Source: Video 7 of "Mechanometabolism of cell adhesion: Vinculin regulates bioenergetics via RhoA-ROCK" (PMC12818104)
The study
The authors compare parental MDA-MB-231 human breast adenocarcinoma cells with cells of the same line in which vinculin, which links the actin cytoskeleton to focal adhesions, has been knocked out. They measure energy metabolism, migration, cell shape and protrusions, and use drugs to test the part played by Rho kinase (ROCK) and myosin II.

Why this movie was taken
It is one of a set of four (parental or knockout cells, each with the ROCK inhibitor Y-27632 or its vehicle). This one shows parental cells, with vinculin, on a 2D surface after 20 h in the vehicle only (deionized water), so no inhibitor is present. Single panel, phase contrast, no fluorescent marker; 10x objective, 37°C and 5% CO2. Frames are about 4 s apart, with a printed clock running from 0 to 298 s. Scale bar 100 µm.

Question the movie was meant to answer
What do the shapes and edges of parental cells do over about 5 min without ROCK inhibition, and what kinds of protrusion, if any, do they make?

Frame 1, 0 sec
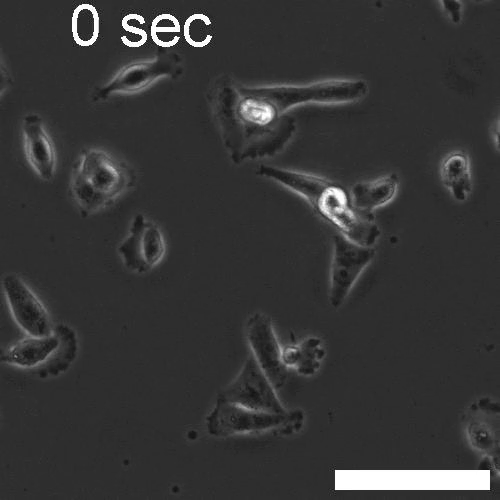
These are MDA-MB-231 breast carcinoma cells, mesenchymal in habit, which crawl singly on a flat surface. Their shape reflects a balance. Arp2/3-driven actin polymerization pushes out thin sheets (lamellipodia), while myosin II, activated through ROCK, tightens the cortex and pulls on focal adhesions, where vinculin couples integrin-bound talin to actin. If adhesion and protrusion dominate, a cell spreads; if cortical tension and internal pressure dominate, it tends to round up and may bleb. With vinculin present and ROCK uninhibited, this movie gives the baseline for the knockout and Y-27632 conditions.

At the start most cells are attached and many are polarized, as spindles, wedges or fans. One has spread a broad lamella on one side of its body and keeps a process roughly 50–60 µm long on the other, probably a trailing tail, though direction cannot be judged yet. Dark, scalloped margins on this and several other cells suggest ruffling lamellipodia, but a single frame cannot separate ruffles from small blebs; the small lobed cell beside the lower cluster is the most ambiguous. Two cells have very phase-bright, thick central bodies while still holding extended processes, so they are only partly rounded, perhaps contracted or overlain by another cell. Whether these edges cycle is the next question.

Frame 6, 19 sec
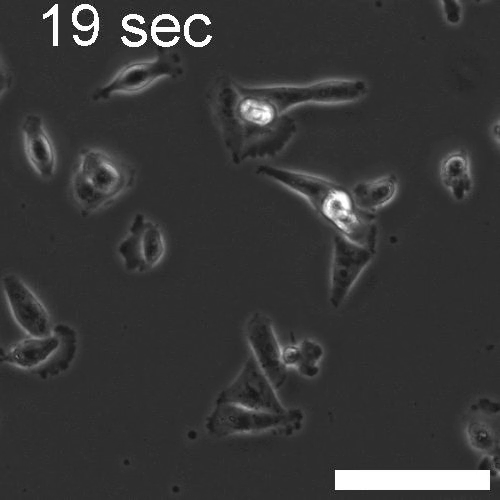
The middle cell is moving its thick, phase-bright body toward its broad end while its outline stays anchored. The body shifts about 4 µm in 19 s, fast compared with typical crawling of these cells, yet the tip of the long process stays put, so this is not tail release. Actomyosin tension, intact here because ROCK is uninhibited, may be drawing the nucleus and cytoplasm forward, but the body could also be a second, rounded cell sliding over the first; phase contrast cannot separate these. At the broad end, a compact dark patch becomes a thin band along the margin, as expected of a ruffle being remodelled.

The small lobed cell reshapes fastest: several knobs merge into a smoother outline within 3–7 s, then the margin splits into two broad lobes. That pace fits blebs, though the lobes look dark and flat, so fast ruffling remains possible. Most other cells keep their shape, with only slight changes at their scalloped edges.

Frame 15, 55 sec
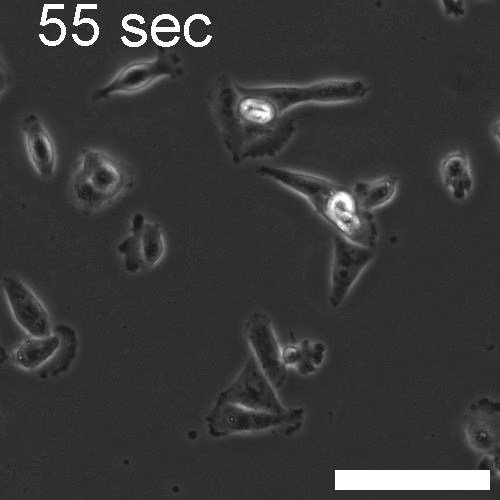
The edges do cycle, with most cells holding their positions. At the middle cell's broad end, a round dark knob appears within one 4 s step at about 23 s, a second bulge joins it by 35 s, and the lobed band then thins by 55 s with little net advance. Such abrupt outward swelling followed by slower withdrawal fits small blebs at least as well as an actin-driven ruffle. The bright body still creeps that way, but only about 2–3 µm in 36 s, slower than before, so the earlier shift was not a steady pace.

The small lobed cell shows the same rhythm more clearly. Its outer lobes sink back by a few micrometres until 31 s, then the edge jumps out 4–5 µm by 39 s and breaks into several rounded knobs. Fast swelling and slower retraction are the signature of blebs elsewhere: pressure lifts membrane off the cortex, then a new contractile cortex forms and pulls it in [PMC4632591]. That makes blebbing the likelier reading here, though no label shows the cortex. The cell with one frilled side divides that sheet into separate lobes, one jutting from its end.

The large fan-shaped cell's process changes at its tip without retracting, so "trailing tail" remains unproven. A dark bar becomes clearer across its bright body from about 47–55 s.

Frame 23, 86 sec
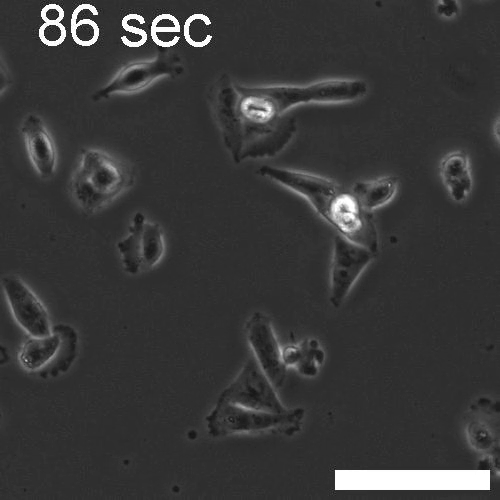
The cell with the crescent-shaped lamella is letting go of its rear. At 55 s its body still tapers toward a thin trailing edge; by about 63 s the taper has gone, and the rear rounds up and moves some 3–4 µm toward the lamella by 86 s. Loss of rear adhesion under actomyosin tension would do this, although neither is labelled here.

The middle cell shortens its thick body while still carrying it forward: the rear advances about 3 µm and the front about 1 µm, and the hooked mass becomes two rounded, abutting lobes. Actomyosin tension probably drives this rounding, but two lobes also leave room for an overlying cell. The long process keeps its tip. At the broad end, the dark margin flattens along most of its length and persists mainly at one corner, so the protrusions withdraw without widening the cell.

The frilled cell keeps a joined sheet along its side, but the dark rim breaks into small knobs, some appearing within a single 4 s step, so it may combine a lamellipodium with small blebs. The small lobed cell again lets its outer edge sink slowly by about 3–4 µm to 78 s and throws out a new lobe by 86 s, as blebs would. The fan-shaped cell's process withdraws its pointed tip by about 2 µm and ends bluntly, a local change rather than tail release. The dark bar in its bright body grows more distinct.

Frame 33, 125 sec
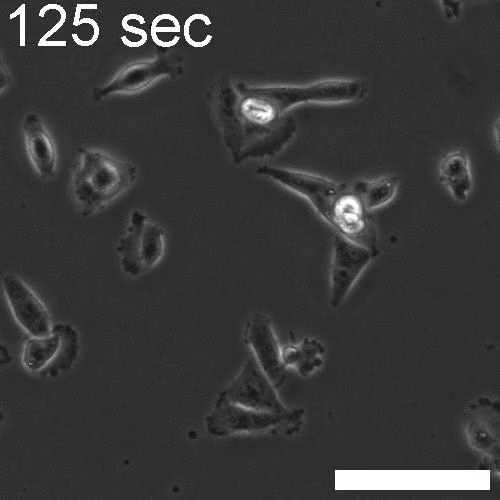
The cells keep remodelling their edges without moving away, and protrusion appears at several separate sites. The fan-shaped cell's blunt process grows a small dark frill beyond its tip from about 106 s, and from about 122 s a dark knob pushes out where the process meets the fan. Both suggest local actin assembly or small blebs rather than a passive trailing tail, though the process's wide distal part could be a separate spindle cell. The rounded cell left of the fan becomes more angular, pushing out a short knobbed corner. The isolated cell to the right of the middle cell shoots out a blunt knob within one 4 s step at about 106 s and draws it back by 118 s, a bleb-like pace.

The frilled cell thins its side sheet, leaving small knobs along a pale rim, while the dark lobes at its two ends enlarge, so protrusion is moving to its poles. The small lobed cell swaps its few large knobs for more, smaller ones, still consistent with blebbing. The crescent-lamella cell draws its rear in by another 3 µm or so.

The middle cell's bright body shifts about 2 µm and stays two closely pressed lobes. In the fan-shaped cell's bright body, the persistent dark bar resembles a metaphase plate, so this may be a mitotic cell rather than a contracted one, perhaps lying on spread neighbours. The bar does not split, and without a DNA label this is a guess.

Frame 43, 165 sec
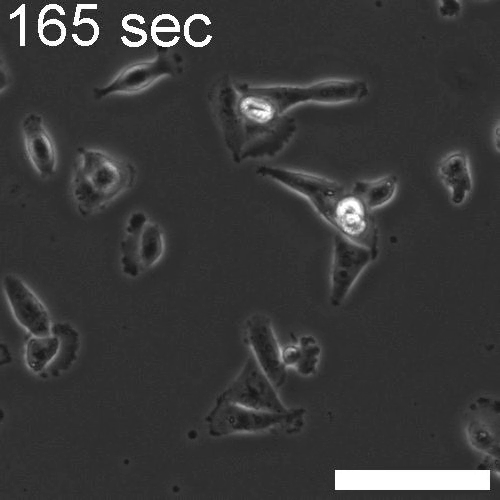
The cells continue to extend and withdraw short protrusions on largely fixed outlines, with little net gain of ground. At the middle cell's broad end, the compact dark corner lengthens into a band along the margin, regrowing an edge that had mostly flattened by 86 s. A continuous band favours an actin-driven ruffle over separate blebs, so this edge may use both. Its bright body creeps about 1–2 µm the same way with its two lobes still distinct, so an overlying cell remains possible.

The small lobed cell pulls its outer side in by about 4 µm while its lobes stay rounded, consistent with bleb retraction by cortical myosin. Before that retraction ends, a new lobe springs from another side at about 153–157 s, so swelling and shrinking run side by side around the same body. The frilled cell has lost most of the dark sheet along its side and keeps dark lobes at its two ends, the upper one broadening into a cap. Whether the side sheet has withdrawn or only thinned is unclear in phase contrast. The isolated cell to the right of the middle cell loses side lobes and extends a blunt end. The crescent-lamella cell's rear slows, gaining only about 1 µm.

The fan-shaped cell's dark bar persists unsplit, compatible with metaphase but not proof.

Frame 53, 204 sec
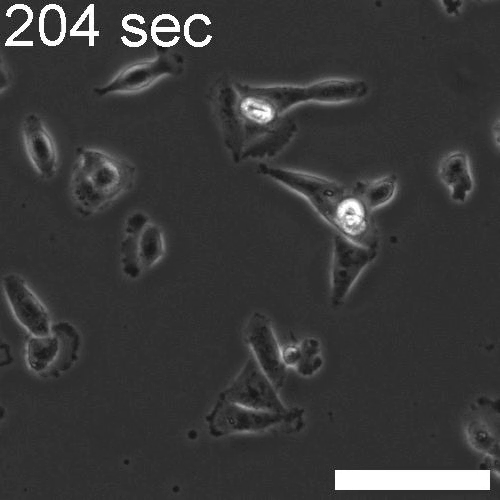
The cells keep turning over their edges without travelling. The middle cell's regrown band shortens and breaks into patches gathered at the corner, without gaining ground. A margin that forms and breaks up within a minute or two suggests a protrusion that does not secure lasting adhesion, though phase contrast shows neither actin nor adhesions. Its bright body hardly advances, and a dark line between its two lobes stays visible on one side, so they remain separate without visibly moving toward fusion or division.

The small lobed cell exchanges many small knobs for fewer, larger round lobes and regains about 2–3 µm on its outer side. It does so in sudden steps rather than gradually: new lobes appear at about 169, 188 and 204 s, each between one frame and the next. Steps this quick fit membrane pushed out by cytoplasmic pressure better than an edge growing by actin assembly, which usually moves more steadily. The frilled cell keeps its dark lobes at the two ends, while the side between them stays pale, so its protrusion is now essentially bipolar.

The fan-shaped cell's bar remains unsplit, so anaphase has not visibly begun if this is metaphase.

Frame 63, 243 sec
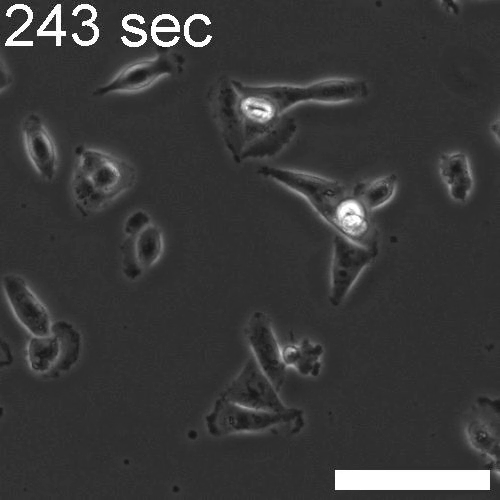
The middle cell's phase-bright mass resolves into two unequal rounded lobes, with the smaller one bounded by a sharp arc that becomes clearer from about 224 s. A large bleb inflated by cortical pressure could do this, but the smaller lobe looks granular rather than clear, so a second rounded cell lying against the first, or a cell dividing, is also possible. The anchored processes barely move. The margin at the broad end smooths into a band again by about 216 s, nearly fades by 231 s and is back by 243 s, so this edge cycles within half a minute. A small dark patch in the notch beside the upper right arm flickers without lasting growth, probably a short-lived local protrusion.

The small lobed cell breaks its few large lobes into smaller knobs again, another turn of the cycle that fits blebbing. The frilled cell widens the dark cap at its upper end, while the lobe at its lower end shrinks, so its two poles are not equally active. The isolated cell on the right broadens and roughens its margin. None of these changes carries a cell forward.

The fan-shaped cell's bar is still unsplit, so anaphase remains unseen.

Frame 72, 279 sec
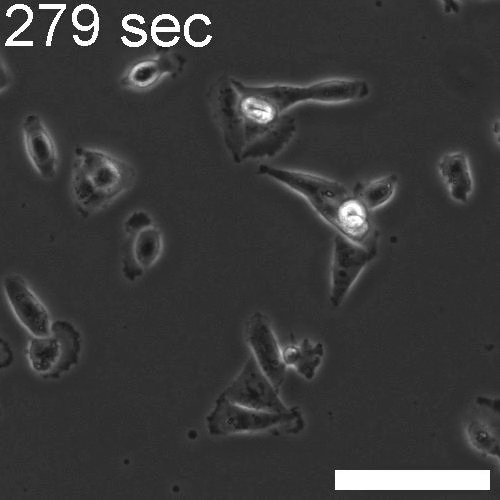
The spindle cell to the left of the fan-shaped cell pulls in its rear far more abruptly than the crescent-lamella cell did. Its thin tail barely moves until about 251 s, shortens by roughly 10–12 µm in the next 8 s, then slows, for a total of about 17–18 µm. This sudden start and slowing fit a tail under tension losing its adhesion, recoiling elastically and then contracting more slowly. ROCK-driven myosin II probably supplies the tension, though the movie does not test this. The body thickens and rounds, becoming phase-bright, and shifts about 3 µm toward the frilled opposite end, which stays anchored. That makes the frilled end the likely front, although it has not advanced.

The arc around the middle cell's smaller lobe softens on one side but stays sharp on the other, so the two lobes remain distinct. The small lobed cell briefly carries narrower, more angular projections by 279 s, but it also throws out a new lobe within one 4 s step at about 259 s, so its edge still moves as blebs do. The fan-shaped cell's bar tilts slightly but shows no clear split.

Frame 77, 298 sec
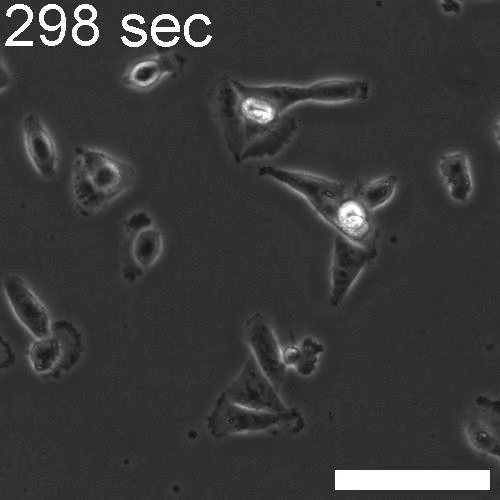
The small lobed cell returns to round knobs: a new lobe springs up at about 282 s, the angular projections close into compact lobes by about 286 s, and these break into several smaller knobs by 298 s. The angular phase was brief, and the sudden appearance of the lobe again fits pressure-driven swelling, with myosin-driven retraction to follow; fast ruffling remains a less likely alternative.

The middle cell loses the dark protrusion in its upper notch, which breaks into faint specks over about 10 s, as expected if local actin assembly stops without firm adhesion. Its bright lobes stay distinct but make no progress toward separating. The retracting spindle cell shortens its tail only slightly more, fitting the slow contraction after recoil.

The fan-shaped cell's bar never splits, so mitosis remains unproven. Over five minutes these parental cells mostly keep their outlines while their edges cycle, combining ruffle-like sheets with bleb-like knobs in some cells.

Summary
These MDA-MB-231 cells mostly hold their outlines on existing attachments while their edges turn over within tens of seconds. The timing separates two kinds of edge. The small lobed cell throws lobes out by several micrometres within one or two 4 s steps and draws them back over roughly 20–40 s, again and again, as blebs do when pressure lifts the membrane and a new cortex pulls it in [PMC4632591]. The crescent lamella of the lower-left cell almost never jumps like this and shifts slowly, as an actin-driven sheet would. The middle cell's dark margin swells abruptly (23–43 s), flattens, regrows as a smoother band (by 165 s), and nearly fades and returns between 216 and 243 s, so it may use both.

The middle cell's phase-bright body shortens and its rear edge moves about 14 µm, mostly by 165 s, within an outline that barely changes. Two cells withdraw their rears in different ways. The crescent-lamella cell loses its trailing taper at about 55–63 s and draws its rear in by at least 10 µm by 165 s, gradually; its lamella gains only about 2–3 µm locally, late in the movie. The spindle cell retracts its tail suddenly after 251 s, by about 20 µm at 298 s, and rounds up.

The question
The movie answers this partly. Without ROCK inhibition, most parental cells remain spindles, wedges or spread fans for 5 min (compare 0 and 298 s). They do make protrusions: broad scalloped sheets that look like ruffling lamellipodia (lower-left cell throughout), and short rounded lobes that behave like blebs (small lobed cell throughout; the isolated cell near 106 s; the middle cell's margin at 23–43 s). The frilled cell seems to mix both. Most protrusions withdraw without gaining ground, although a lamella reaching in from beyond the field edge beside the lower-left cell does advance about 4–5 µm between 55 and 298 s. Long processes are present from the start, but none grows substantially. Speed favours blebs over folded ruffles in the lobed cell, but membrane and actin labels would be needed to prove it, and this movie alone cannot show what vinculin or ROCK contributes.

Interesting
1. The middle cell's bright body slides across a flat region whose outline stays put, leaving a small refractile granule behind, and from 243 s a sharp arc separates two nested lobes. The upper right arm and lower wedge also have their own bright borders. This could be a rounded cell crossing spread ones, or even one cell entering another. Overlap seems fairly likely; internalization is speculative. Confocal imaging with mixed membrane labels and a DNA dye would tell.

2. The frilled cell starts with a sheet along one side (0 s), loses most of its dark part between 86 and 145 s, and then protrudes mainly at its two poles. It may be switching from lateral spreading to a bipolar axis. I am confident of the redistribution, not its cause. Rac activity and actin reporters, followed for hours, would test it.

3. The fan-shaped cell's bright body keeps an unsplit dark bar from 55 to 298 s, above or within a spread, anchored cell. It may be in metaphase, with moderate-to-low confidence. Labelled histone, membrane and paxillin would show whether it divides and whether those adhesions are its own.

